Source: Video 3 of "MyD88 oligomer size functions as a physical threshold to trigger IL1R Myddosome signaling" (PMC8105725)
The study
The authors place living EL4 cells, a mouse lymphoma T cell line, on a glass-supported lipid bilayer carrying freely diffusing IL1β, the ligand of the IL1 receptor. They film signalling proteins where the cell touches the bilayer with TIRF microscopy, which lights only a thin layer next to the glass. MyD88 is an adaptor protein and IRAK4 a kinase; both are components of a signalling complex called the Myddosome.

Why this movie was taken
It films both proteins together in one cell. The cell is CRISPR/Cas9 edited so that MyD88 carries GFP and IRAK4 carries the red fluorescent protein mScarlet, both at their own gene loci. Left panel: MyD88-GFP in grey. Middle: IRAK4-mScarlet in grey. Right: merge, MyD88 green and IRAK4 magenta. IL1β on the bilayer is not shown. Methods give a 1 s frame interval for such two-colour films; the printed clock runs from 0 to 199 s. Scale bar 5 µm.

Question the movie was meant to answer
How are MyD88 and IRAK4 distributed at the cell surface over time, and how do their signals relate in place and timing?

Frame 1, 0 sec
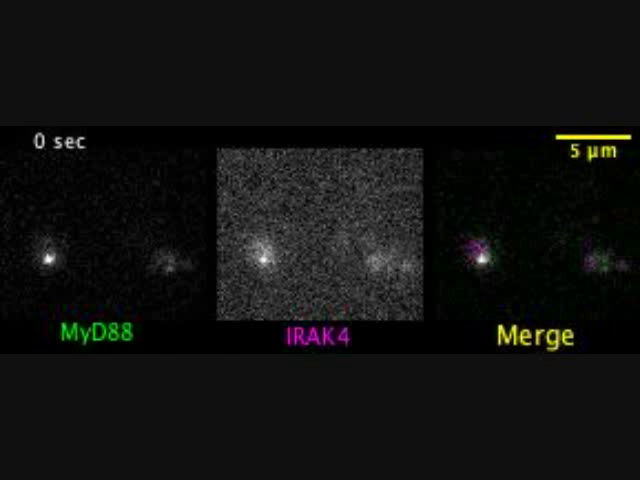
The EL4 T cell is only beginning to touch the IL1β bilayer, yet one site already holds both MyD88 and IRAK4. From other work, bilayer-bound IL1β engages IL1R1 and its co-receptor, bringing their cytoplasmic TIR domains together. MyD88 docks there through its own TIR domain, and its death domains stack into a helical oligomer. That oligomer offers binding surfaces for the death domain of IRAK4, whose kinase activity and scaffolding pass the signal toward NF-κB. Because both proteins are tagged at their own loci, spot brightness roughly reports how many near-native copies have gathered at the membrane. The experiment asks whether IRAK4 joins MyD88 assemblies, and after what delay.

Here MyD88 forms one compact, bright punctum, and an IRAK4 punctum coincides with it, consistent with a Myddosome that has already recruited its kinase; which arrived first cannot be told from this frame. A looser IRAK4 haze beside it, and faint patches of both proteins several micrometres away, are probably cytosolic protein where membrane has come close enough to the glass for TIRF to light it. The patches could be two footholds of one cell, and most of the surface between them shows no detectable assembly.

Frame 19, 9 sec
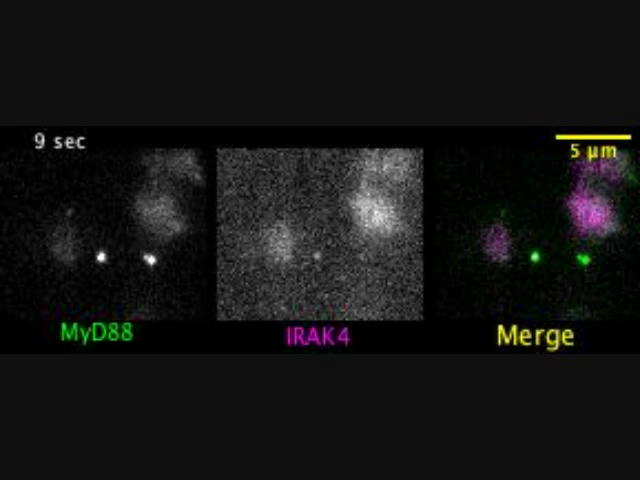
The cell now holds MyD88 assemblies that outlast the membrane patches around them, with only intermittent IRAK4 on board. The first punctum stays compact and bright as it travels about 3.5 µm away from the haze that surrounded it at contact. Its IRAK4 signal is strong for the first 2 s and lost at 3 to 4 s, then reappears on it weakly at 5, 7 and 9 s, when no haze lies there. Part of the initial IRAK4 was probably cytosolic protein in nearby membrane, but the returns support a few kinase molecules binding and leaving a real MyD88 assembly.

At the second foothold, MyD88 condenses into two puncta by about 3 s, which draw together until barely resolvable. They carry no clear IRAK4, as expected if MyD88 oligomerises first. The two sites also converge, from roughly 8 to just over 3 µm apart, mostly because the first punctum moves, at up to about 0.7 µm/s. That is faster than cortical actin flow measured under other T cells (mean 0.09, up to 0.36 µm/s; PMC2912367), so the settling cell probably carries its membrane, and receptors on mobile IL1β, across the bilayer. Meanwhile broader contact patches enlarge elsewhere without forming clear puncta, so membrane proximity alone does not account for the assemblies.

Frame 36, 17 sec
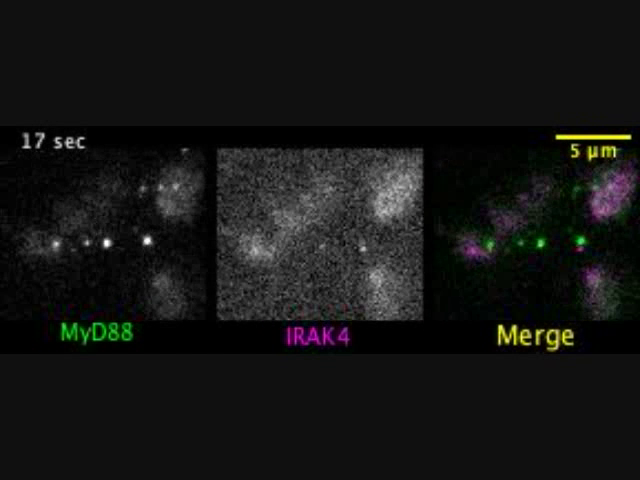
The cell is now nucleating MyD88 assemblies at several new sites, while one older assembly begins to hold IRAK4. By 17 s, two dimmer MyD88 puncta lie beside the first, one at the edge of a contact patch, and a few faint ones sit in or near the largest patch. The patches I described as lacking puncta therefore do form them, perhaps after their receptors have had time to bind IL1β. None of the newcomers carries a distinct IRAK4 spot, though haze could hide a weak one.

At the second foothold, IRAK4 first coincides clearly with MyD88 at 12 s, about 9 s after MyD88 condensed there. It dims at 14 s but is strong again on MyD88 by 16 s, and at 17 s the IRAK4 spot sits about 0.5 µm from the MyD88 peak. This order fits MyD88 assembling before it recruits kinase, with the kinase then visible for most of the next 5 s. The offset could reflect a neighbouring MyD88 punctum, briefly resolved at 14 s, or movement between exposures if the channels were imaged in sequence. The first punctum regains only weak IRAK4, at 12 to 13 s and perhaps 17 s.

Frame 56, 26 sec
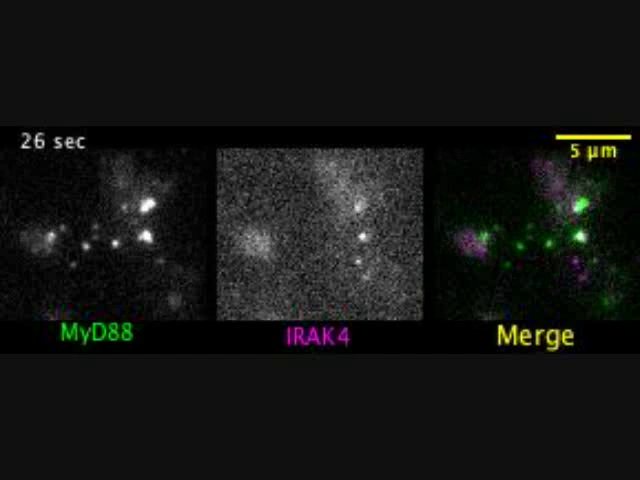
The cell is building its largest MyD88 assembly yet, and IRAK4 joins only after MyD88 has accumulated. In the largest contact patch, faint MyD88 puncta give way by 19 to 21 s to bright clustered signal on the patch's inner side, which brightens into a large, sometimes elongated assembly by 23 s. This suggests coalescence plus further recruitment. It ends about 2 µm from the second foothold, continuing the convergence. A coincident IRAK4 spot emerges there at 24 s, roughly 4 to 5 s after MyD88 brightened, and stays through 26 s, though nearby haze weakens that timing.

At the second foothold, IRAK4 sits on or next to MyD88 from 18 to 22 s, fades from 23 to 25 s, then returns at 26 s squarely on MyD88. The kinase there has now been present for most of 12 to 22 s, so this is more than a passing coincidence. The first punctum has no clear IRAK4 over the same interval although its MyD88 is just as bright, so a visible MyD88 cluster alone does not guarantee recruitment.

A separate IRAK4 spot without matching MyD88 appears around 21 s and drifts about 2 µm toward the second foothold, perhaps on a vesicle. Such a particle could also explain the offset spot at 17 s.

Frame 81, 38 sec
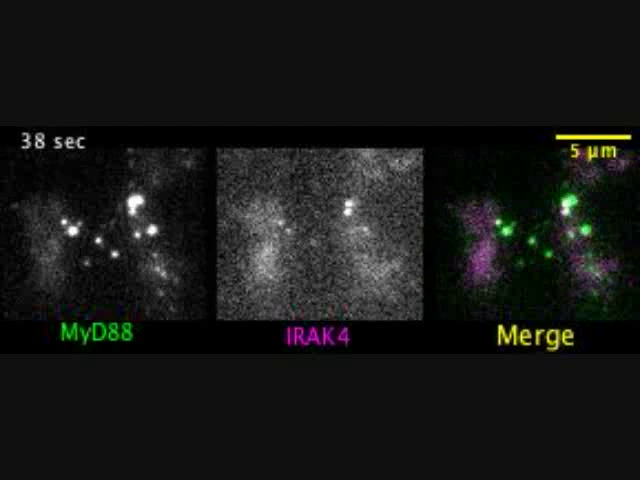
The cell is drawing MyD88 assemblies into larger clusters, and IRAK4 now stays for several seconds on selected ones. The largest assembly gathers in neighbouring MyD88 puncta by about 34 s, one of which already carries IRAK4 at 32 to 33 s. IRAK4 there stays visible but shifts in position, and by 36 to 38 s forms two spots about 0.6 µm apart toward one side, leaving much of the MyD88 signal without strong IRAK4. This suggests that the assembly contains several Myddosomes at different stages rather than one uniform complex.

Elsewhere IRAK4 signal comes and goes while MyD88 persists. It weakens gradually at the second foothold from 28 to 34 s, is lost by 35 to 37 s, and is weak again at 38 s. In the opposite patch, MyD88 builds up and joins with neighbours, and IRAK4 appears on it at 28 s, only a second or two after MyD88 condenses. It remains through 35 s, when it is brightest, then weakens by 36 to 38 s. A small punctum between the footholds, MyD88-positive since about 16 s, shows IRAK4 briefly at 27 s and then from 31 to 36 s. Its neighbour, the first punctum, stays negative at similar MyD88 brightness. So large size is not required for recruitment, and high MyD88 does not ensure it. Kinase release is a plausible cause of the losses, though passing vesicles or slight movement out of the TIRF layer could contribute.

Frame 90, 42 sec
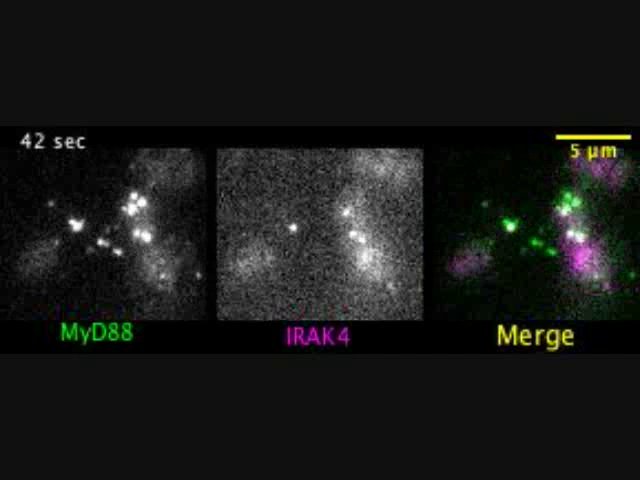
The cell is loading IRAK4 onto more of its established MyD88 assemblies. In the opposite patch, IRAK4 brightens again on the larger MyD88 punctum by 39 s and persists through 42 s, while a neighbouring MyD88 punctum joins it. The surrounding haze withdraws by 40 s, so cytosolic IRAK4 cannot easily explain this spot; stable binding to MyD88 oligomers is more likely.

At the second foothold, a neighbouring MyD88 punctum brightens and draws to about 0.6 µm away. It shows IRAK4 from about 40 s, and both are positive by 42 s, though haze rising beside them adds background.

The largest assembly now resolves into about four MyD88 puncta, only one clearly carrying IRAK4 by 41 to 42 s. This supports separate complexes at different stages, held close rather than fused. The two puncta between the footholds remain without clear IRAK4. An IRAK4 spot without MyD88 appears only at 41 s, so unrelated particles still pass through.

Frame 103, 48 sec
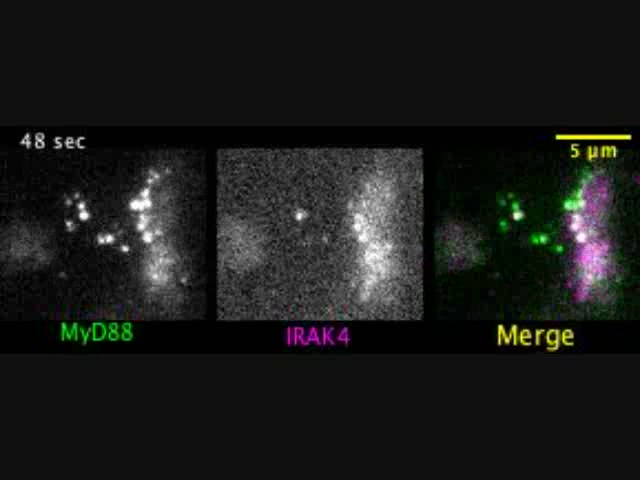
The cell keeps IRAK4 selectively on one MyD88 complex while the cluster around it spreads apart. In the opposite patch, the joined MyD88 puncta separate from 43 s into several distinct ones by 47 to 48 s, so they were neighbours held close rather than a fused assembly. IRAK4 stays bright on one of them through 44 s, is undetectable for the single second at 45 s although MyD88 persists, then returns by 46 s and is bright at 48 s, while the neighbouring puncta stay negative. So the kinase is present for nearly the whole interval. The one-second gap could be release and rebinding of a few molecules, a small reshuffling of puncta, or fluorophore blinking.

At the opposite edge, contact haze broadens into a nearly continuous band as membrane spreads against the bilayer. The largest assembly and second foothold become a chain along its inner border, and new MyD88 puncta extend that chain by 47 to 48 s, without clear IRAK4. Its lower puncta carry IRAK4, but haze makes the amount uncertain. Between the footholds, only faint IRAK4 spots appear, at 44 and 48 s.

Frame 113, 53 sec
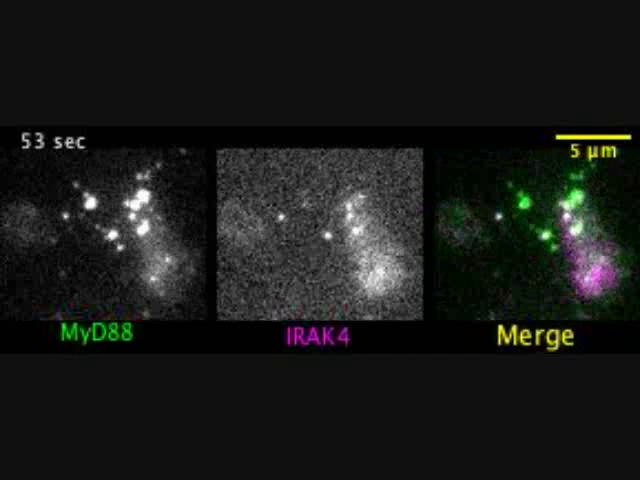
The cell is regrouping its MyD88 assemblies, and IRAK4 is gained at some sites while one long-loaded site dims. In the opposite patch, neighbouring MyD88 puncta draw into one bright spot by 51 to 53 s. Its IRAK4 stays strong until 51 s, weakens at 52 s and falls to a trace at 53 s. A small outlying MyD88 punctum, previously negative, becomes clearly IRAK4-positive at 52 to 53 s. Recruitment therefore seems to be decided within each complex rather than shared across a cluster. The dimming is better explained by kinase release than by lift-off from the glass, since MyD88 stays bright.

Between the footholds, the paired puncta close into one by about 50 to 51 s, and IRAK4 appears there at 51 s and is brightest at 53 s. That MyD88 was present long before, so this supports late kinase joining.

Along the chain, membrane haze withdraws from the upper part, exposing several discrete IRAK4 spots on MyD88. That resolves my doubt that haze explained them. The brightest MyD88 cluster there carries only weak IRAK4. New MyD88 puncta also appear within the remaining haze, where IRAK4 cannot be judged.

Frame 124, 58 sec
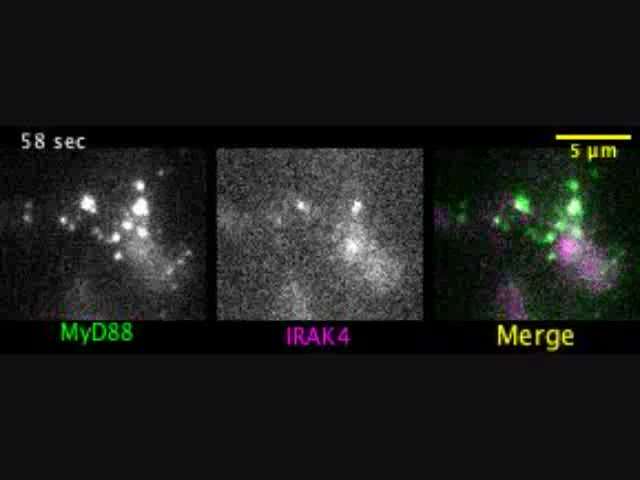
The cell is redistributing IRAK4 among MyD88 assemblies, and its two brightest clusters, both IRAK4-poor at 53 s, now carry it. In the opposite patch, IRAK4 is still weak at 54 s, then returns on the persistent MyD88 cluster at 55 s and remains through 58 s, so a 2 to 3 s dip interrupts a much longer stay. The chain's brightest cluster, faintly positive before, gains a clear IRAK4 spot over the same period. This supports repeated or added recruitment onto MyD88 already in place.

Elsewhere the kinase drops away: it fades from the punctum between the footholds by 57 s, and weakens on the outlying punctum from 54 s until it is not detected at 58 s, while MyD88 stays at both. The chain also loses its separate upper IRAK4 spots, though regrouping of its puncta makes release hard to distinguish from movement. An IRAK4 spot beside the chain at 55 to 57 s lacks MyD88 and could be a passing vesicle.

The strongest IRAK4 haze shifts inward without an equally bright MyD88 cluster, so it is probably cytosolic or on an internal compartment. At the cell's far edge, two small MyD88 puncta emerge by 58 s without distinct IRAK4, suggesting nucleation continues.

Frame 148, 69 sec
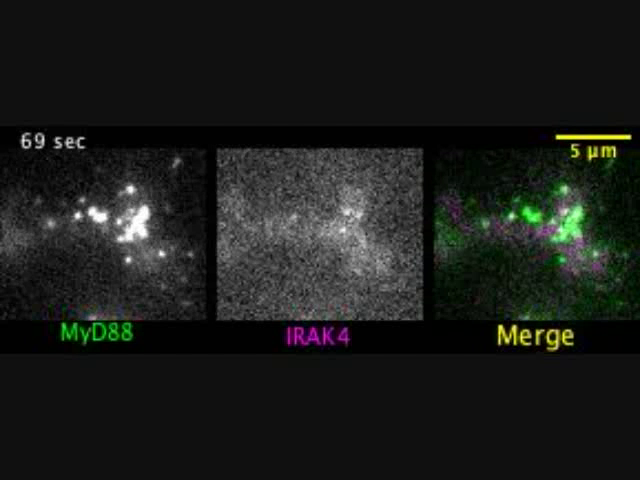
The cell is gathering its MyD88 assemblies into a tighter cluster without a matching gain in IRAK4. The chain's scattered puncta draw together from about 63 s into a knot roughly 2 µm across by 69 s, and the opposite patch moves closer, from about 3.5 to 2.5 µm centre to centre. That is about 0.1 µm/s, close to the mean cortical actin flow measured under another T cell line (0.09 µm/s; PMC2912367), so inward flow could carry both, though actin is not labelled here.

On the chain, the small punctum at the outer end, MyD88-positive for several seconds, gains IRAK4 by 60 s and keeps it to about 67 s. The brightest complex is clearly loaded to about 61 s, then shows weaker spots within the bright MyD88 knot, so close packing does not load every complex. In the opposite patch, IRAK4 leaves most of the cluster by 60 s, but one punctum there and the outlying punctum stay weakly positive to about 64 s.

Haze over the lower membrane recedes in both channels, so contact is shrinking there. Kinase release probably explains the losses on persistent MyD88, but mScarlet bleaching may contribute. A MyD88-free IRAK4 particle appears briefly at 65 s.

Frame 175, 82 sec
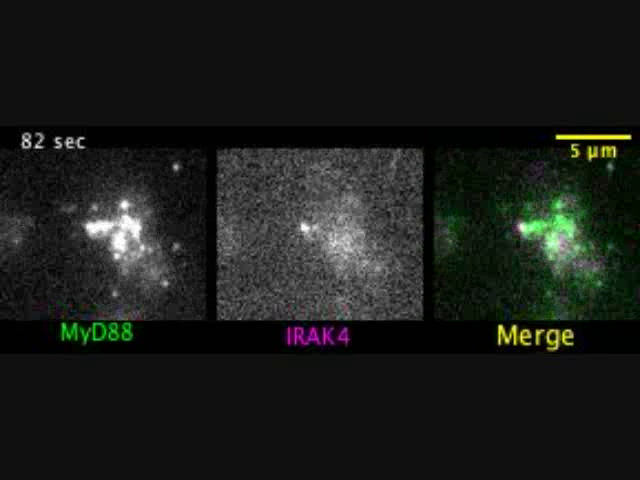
The cell closes the gap between its two main MyD88 clusters, while IRAK4 concentrates at one end of the joined structure. In the opposite patch, MyD88 puncta line up in a short row by 75 to 77 s, and by 80 s this row meets the knot. Earlier regrouping and spreading warn that this may be close packing rather than fusion; cortical flow remains a plausible carrier.

IRAK4 coincides with the opposite patch at 72 to 74 s and drops to a faint trace at 75 to 77 s. It then returns at the row's outer end at 78 s and stays bright through 82 s. MyD88 persists throughout, so repeated kinase binding to existing assemblies is likely, although the return is on a different punctum of the row. This bright return shows that bleaching has not exhausted the IRAK4 supply, though it could still dim bound molecules.

The knot shows small IRAK4 spots from 73 to 77 s, but by 82 s mostly haze. Contact beside it spreads as a lobe around 75 to 77 s and then recedes, leaving small MyD88 puncta near its edge without distinct IRAK4.

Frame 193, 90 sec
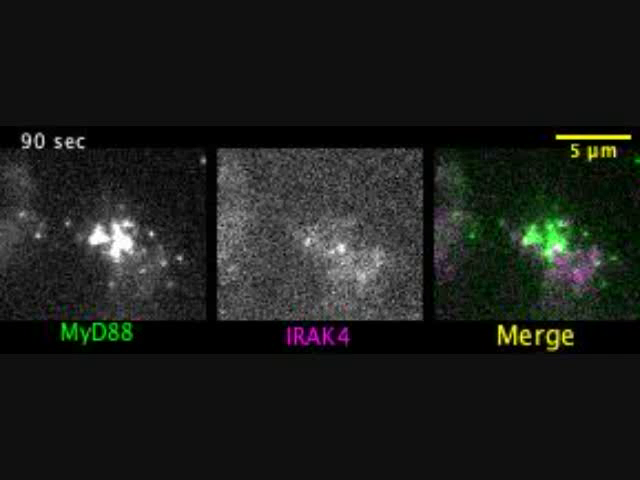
The cell is compacting its joined MyD88 clusters, keeping IRAK4 at one end while a second site gains it. Small puncta along the upper side, still separate at 86 to 87 s, draw in by 90 s, leaving a cluster about 3 µm across. Cortical flow remains a plausible driver. The cluster still has lobes and gaps, so its complexes probably remain separate.

IRAK4 stays at the row's outer end through 90 s, dimmer after about 87 s, so this complex has held visible kinase for more than 10 s. A small punctum beside it carries a bright IRAK4 spot for about a second at 85 s. A new IRAK4 spot appears on the knot's lower edge at 87 s and persists through 90 s. It sits on MyD88 that was already bright, which supports late joining, though a particle arriving from the adjacent haze is possible.

That haze contains much IRAK4 but little clustered MyD88, consistent with cytosolic kinase rather than Myddosomes. Across the field, membrane contact expands by 86 s and small MyD88 puncta appear at its border without distinct IRAK4, probably fresh nucleation in this cell or a neighbour.

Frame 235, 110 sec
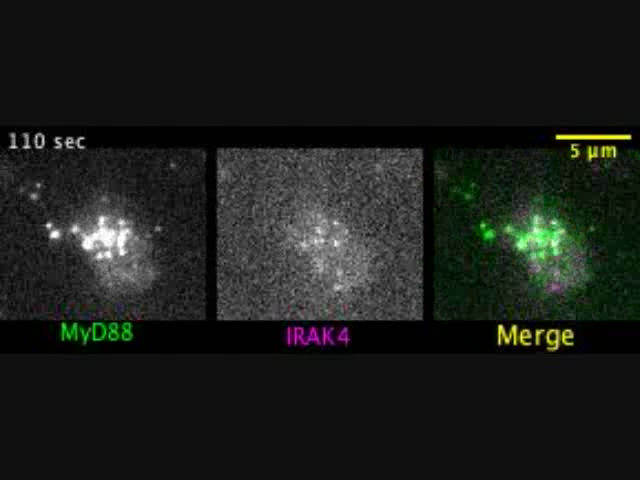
The cell is loosening its MyD88 cluster into separate complexes, and IRAK4 occupies only some of them. The lobed mass still looks merged at 103 s but resolves by 106 to 110 s into a group of puncta about 3 µm across. The earlier compaction was therefore temporary packing, not fusion, as reported for other EL4 cells in which some Myddosome clusters merge and then split (PMC10561168). Slight bleaching or loss of MyD88 could also make neighbours easier to resolve.

IRAK4 is visible on two or three sites in the cluster at 91 to 95 s, is mostly faint spots in haze at 96 s, and forms several clearer small spots again at 100 s and from 104 to 110 s, many of them on MyD88. Repeated kinase joining to existing complexes fits, though weak spots are hard to separate from haze. In the lobe beside the cluster, small MyD88 puncta show at 97 to 99 s and around 104 s, then mostly smooth signal in both channels by 110 s; its IRAK4 spots at 110 s lack matching MyD88.

Toward the opposite contact, two MyD88 puncta brighten by 93 to 94 s, move 1 to 1.5 µm toward the cluster and persist as the haze recedes. One carries clear IRAK4 from 95 to 97 s and the other at 98 s; afterwards they show at most weak, uncertain IRAK4. So bright, lasting MyD88 can recruit kinase without keeping it.

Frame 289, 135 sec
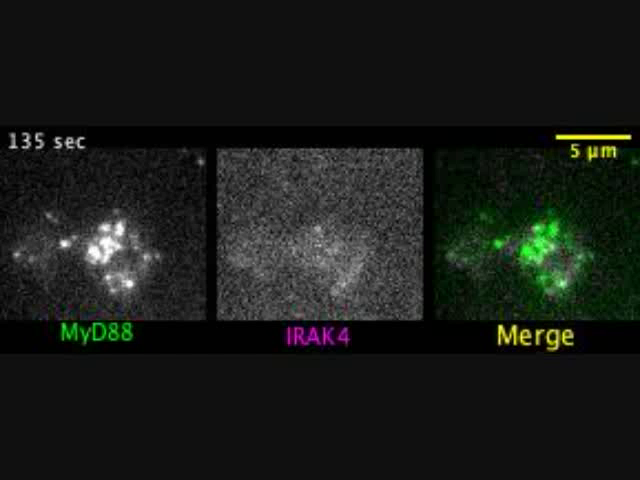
The cell is nucleating MyD88 assemblies in the lobe beside its main cluster, and one of them recruits IRAK4 in sequence. The lobe's smooth signal at 110 s gives way to puncta by 118 s. One near its outer edge is bright with MyD88 from about 119 s without distinct IRAK4, gains an IRAK4 spot at 123 s and keeps it through 131 s, then shows only weak signal by 134 to 135 s. This supports MyD88 first and kinase about 4 s later, held for about 9 s. So the lobe was not just cytosolic background: its membrane could assemble Myddosomes.

IRAK4 also sits on an MyD88 complex at the cluster's upper edge from about 124 to 132 s, then dims. The puncta bridging toward the opposite contact gain brief coincident IRAK4 spots at 111 to 112 and 118 s. Because MyD88 persists at these sites, kinase release is likely, though mScarlet bleaching may contribute.

By 135 s the assemblies have parted into two groups around a MyD88-poor gap. A new contact patch appears by 114 s and later holds small MyD88 puncta, without distinct IRAK4.

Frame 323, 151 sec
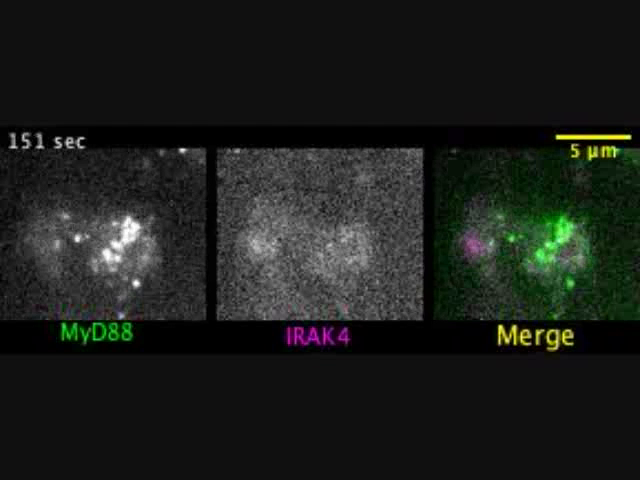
The cell keeps its MyD88 assemblies while stable IRAK4 loading becomes hard to find. The main cluster, compact at 138 to 140 s, spreads by 146 to 151 s into an oblique chain of puncta, another sign that its complexes stay separate. In the lobe, most of the lower group dwindles by 143 s, leaving one bright MyD88 punctum near the outer edge. That punctum is the one IRAK4 joined at 123 s, and it persists to 151 s with at most a faint IRAK4 spot at 139 to 143 s, so MyD88 outlasts the visible IRAK4 by many seconds. Its neighbours may have disassembled, joined the main cluster or been hidden as haze spreads.

A weak IRAK4 spot lingers on the cluster's upper edge until 139 s, and a small one forms within the cluster at 146 s. Spots at 143 and 148 s lack matching MyD88, so passing particles remain likely. By 151 s, IRAK4 is mostly smooth signal in the lobe and the opposite contact, probably cytosolic protein near the bilayer. Release could explain the scarcity of loaded complexes, but late in the movie mScarlet bleaching and noise could hide weak binding.

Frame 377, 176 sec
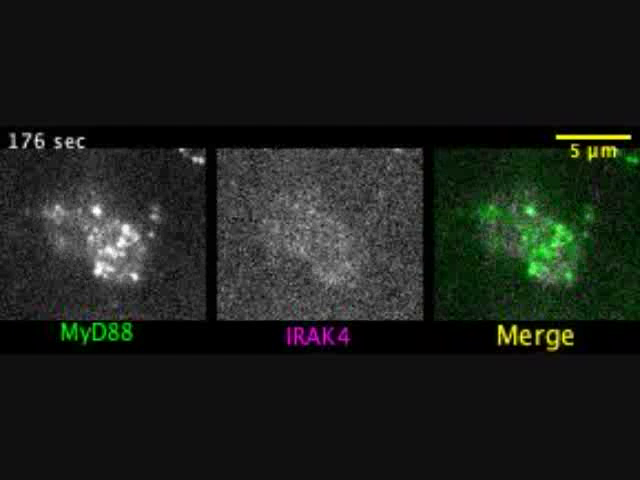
The cell keeps many bright MyD88 assemblies and rearranges them around the lobe, and IRAK4 still joins a few of them, more weakly than before. The oblique chain curves along the lobe's border by 168 s, while smooth IRAK4 signal fills the MyD88-poor interior. By 176 s puncta outline and partly fill the lobe in a group about 3 µm across. Membrane or cortical movement could reposition them, although some new assembly is possible.

The clearest late recruitment is at the chain's end on the lobe border, where an established MyD88 punctum carries weak IRAK4 for most of 164 to 170 s and then loses it. A bright bridging MyD88 punctum, in place for several seconds, shows faint IRAK4 on and off from 169 s, and a sharp IRAK4 spot flashes on bright MyD88 in the cluster for one second at 173 s. Another coincides with the cluster at 159 s and is gone by the next second. Spots at 162 and 163 s lack matching MyD88, so passing particles remain likely.

Toward the opposite contact, more MyD88 puncta appear by 163 s and gather nearer the cluster, without clear kinase. A lobe on the other side also gains MyD88 puncta before its haze recedes. IRAK4 haze itself weakens by 176 s, so bleaching or reduced contact may hide binding; the missing spots cannot establish that kinase has left.

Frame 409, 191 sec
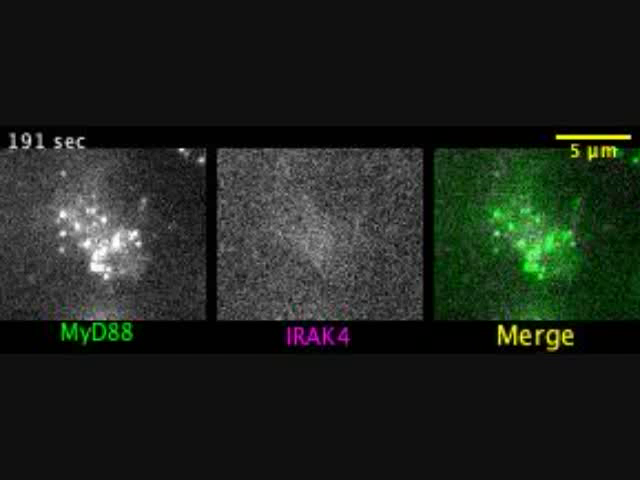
The cell keeps assembling MyD88 on the side facing the opposite contact, where IRAK4 can still stay for several seconds. There, diffuse MyD88 signal sharpens into an arc of bright puncta by 186 s. By 191 s these have spread into separate spots that nearly join the main cluster. New oligomerisation probably contributes, along with movement of existing complexes.

Weak IRAK4 sits on a bright bridging MyD88 punctum in nearly every second from 176 to 183 s, continuing the faint signal seen there earlier. Another coincides with a MyD88 punctum in the opposite group at 177 to 179 s, and again within that group at about 183 s. None remains from 184 s, although MyD88 persists. This shows that late recruitment is still detectable and can last about as long as earlier stays, but these spots are close to the noise. A much brighter IRAK4 particle at 182 s carries no MyD88, so particles still pass through.

In the lobe, puncta gather toward the inner side by 191 s, leaving smoother MyD88 signal at the outer edge. IRAK4 haze now lies mainly between the groups, without distinct spots, so it is probably cytosolic. Bleaching still prevents a firm conclusion that the remaining complexes lack kinase.

